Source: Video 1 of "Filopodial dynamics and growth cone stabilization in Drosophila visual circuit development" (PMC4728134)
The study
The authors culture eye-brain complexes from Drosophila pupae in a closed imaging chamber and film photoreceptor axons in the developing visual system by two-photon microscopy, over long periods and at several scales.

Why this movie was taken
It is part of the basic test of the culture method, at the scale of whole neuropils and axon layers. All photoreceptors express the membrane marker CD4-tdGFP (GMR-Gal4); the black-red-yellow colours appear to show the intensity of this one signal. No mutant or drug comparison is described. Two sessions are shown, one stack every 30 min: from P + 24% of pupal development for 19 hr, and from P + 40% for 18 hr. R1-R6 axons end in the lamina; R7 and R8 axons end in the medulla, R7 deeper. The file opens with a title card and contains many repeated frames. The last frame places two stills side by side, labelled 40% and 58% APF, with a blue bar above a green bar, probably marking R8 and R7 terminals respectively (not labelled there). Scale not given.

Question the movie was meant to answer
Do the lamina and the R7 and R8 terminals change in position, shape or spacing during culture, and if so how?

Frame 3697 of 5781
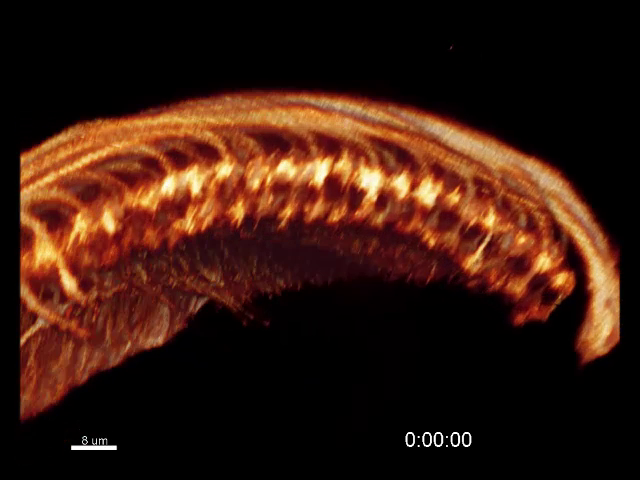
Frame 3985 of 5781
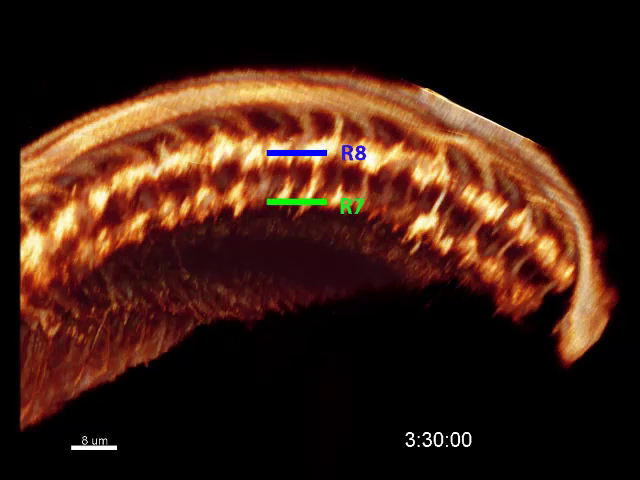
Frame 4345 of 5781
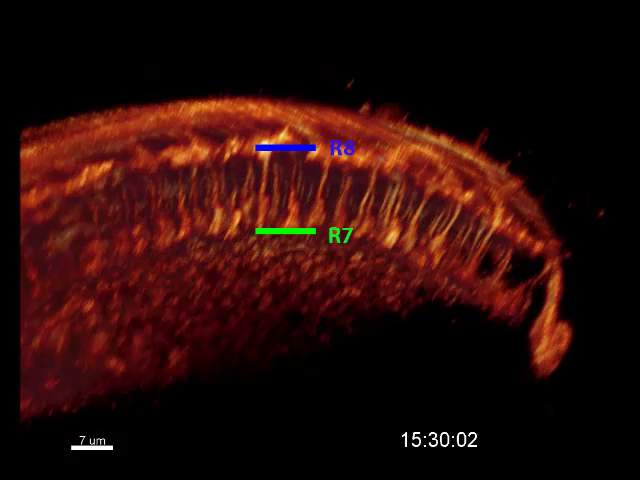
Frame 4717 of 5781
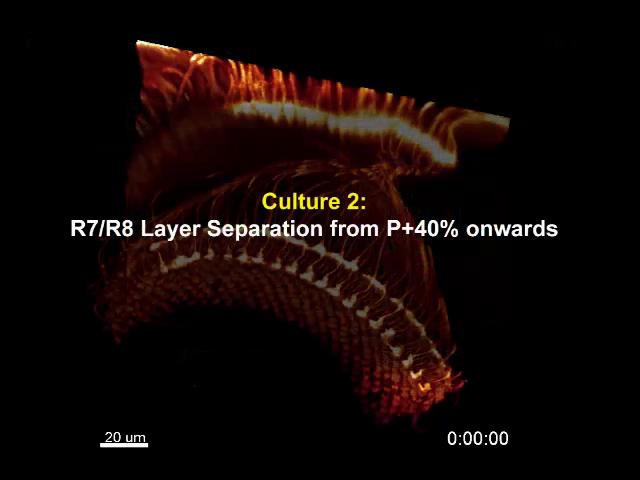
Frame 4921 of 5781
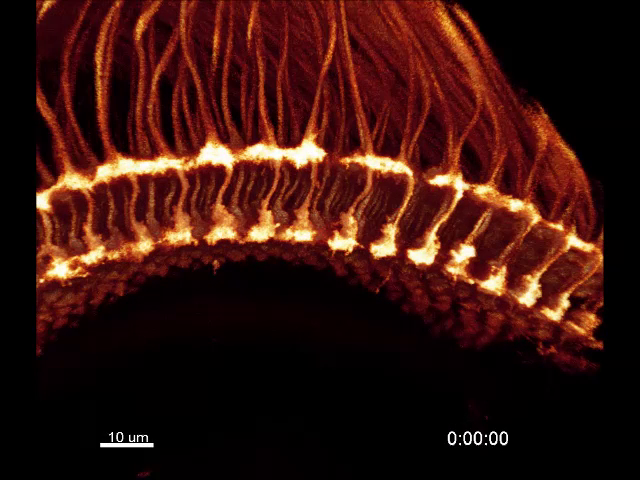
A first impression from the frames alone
Layer expansion slows after a similar time in culture, not at a similar developmental age. Seen: the gap in the younger preparation grows fastest between about 3.5 and 9.5 hr and nearly stops after about 13.5 hr. The older preparation starts at about that final depth, grows again, and stops after about 12.5 hr. Lamina deepening in the older culture also slows after about 15 hr. Inference: a purely stage-driven programme should not pause in one animal near nominal P+37% and run in another from P+40%. The shared timing suggests a limit set by the culture, such as declining ecdysone, nutrients, oxygen or light dose, on growth of the unlabelled neuron processes. There are only two animals, and drift is a rival explanation.

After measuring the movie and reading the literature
Fly brain layers stop thickening in culture
In two cultured fly brains the gap between two layers of light-sensing nerve endings widened for about 10 to 14 hours and then slowed; in the older brain this is probably normal completion of growth, and in the younger one the cause could not be tested.

Tests that the culture-limit idea needs and that I could not run come first: uncultured siblings through time, several brains per start age, and fresh medium or hormone midway. The movies contain none, so the cause of slowing in the younger brain is untested.

Photoreceptor axons R7 and R8 end in two medulla layers that move apart as other processes insert. The first reader saw this slow at a similar culture time in two brains of different starting age and inferred a shared limit.

The slowing is partly confirmed. In the P+40% culture the bars rise from 15.6 to 21 um and level off, and 5 of 5 independent windows level off from 9-12 h. In the P+24% culture the bars slow from 0.51 to 0.15 um/h at 14 h without stopping. My own profiles support that in only 1 of 4 windows; one shows the opposite and two cannot be read. The break coincides with a sample shift and a fall in brightness of about a quarter. The lamina evidence is saturated and discarded.

Elsewhere, the gap itself could be followed in none of five other movies. A thickness proxy in the P+22% culture levels off by about 13 h, and stills of a P+30% culture suggest slowing after 14 h.

A limit shared by both cultures is unlikely. The older brain stops at 20.4-21 um; one P+55% brain at time zero measures 20.9 um under a caption saying separation is complete, and the paper plots equal expansion from P+41% in culture and in the pupa. Normal completion is the best reading there. Equal expansion of scanned and unscanned lobes argues against light dose.

The younger culture stays open. Its gap is about 14.5 um when the movie labels it 50% APF, while the older culture has 19.9 um at that nominal age. Against a culture limit, the paper says pupal brains reached the same thickness ten hours later and neither increased further, and its in vivo panel is no deeper by eye. I first thought that final depth rose with starting age, but the paper's own P+22% panels contradict my value for that age, so I withdraw it.

Hormone is required for early separation, but its depletion was not tested. Fig 2 supplement 1 and Fig 3 were not opened, nor was any other paper.

What remains new is small: a time course for end points the paper already reports, and a coincidence in timing between two single brains.

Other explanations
1. One shared culture limit (first reader), about 15%. For: P+24 and P+40% gaps, the P+22% thickness proxy and, by eye, P+30% all slow at roughly 10-14 h. Against: the P+40% plateau matches in vivo depth; Methods state oxygen and nutrients suffice for at least 24 h.
2. Light dose, about 5%: Fig 2b,e plot equal expansion in scanned and unscanned lobes (caption n = 3 for b).
3. Declining 20-hydroxyecdysone: untested here. It is in the medium at 1 ug/ml, and omitting it impairs separation in P+22% cultures; that shows need, not depletion.
4. Stage-driven in both cultures, about 35%. For: Fig 2f equates 10 h ex vivo with P+20-40% and is 1:1 later; the paper reports no further increase in early cultures or their controls. Against: P+40% cultures grow at once from about the depth where the P+24% culture slows.
5. Shift, tilt, dimming or bar placement, about 30% for the P+24% break; it does not explain 5 of 5 windows at P+40%.

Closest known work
Nearest and only paper opened: PMC4728134 (the source). Same: preparation, end-point plateau, 20-HE dependence, scanned versus unscanned lobes, speed calibration. Left as new: the time course of the gap in its movie and the remark that two start ages slow at similar culture times. Not opened, search openings only: PMC4547045 (long-term culture of pupal brains, mushroom body remodelling) and PMC5936066 (ecdysteroid and juvenile hormone timing of the optic lobe); neither opening mentions layer depth in explants. The wider literature was therefore not tested.

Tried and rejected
An age-graded final depth (10.7, 14.7, 18.3 um from P+22, P+24, P+30%), which I had favoured: dropped, because the Fig 2a P+22% cultures read about 13.6-14.6 um by eye in 2 of 2 lobes, which contradicts the 10.7 um inset estimate from Video 2, and each value is one brain. Saturated-band width as lamina depth: display jump. Right-hand windows at P+24%: layers misassigned after 14 h. R8-R7 tracking in Video 2: R8 merges with overlying fibres, so a thickness proxy was used. Video 5 between 5 and 17.5 h: mostly the sparse green channel. Video 2 P+42%: about 6.5 h shown at this scale.

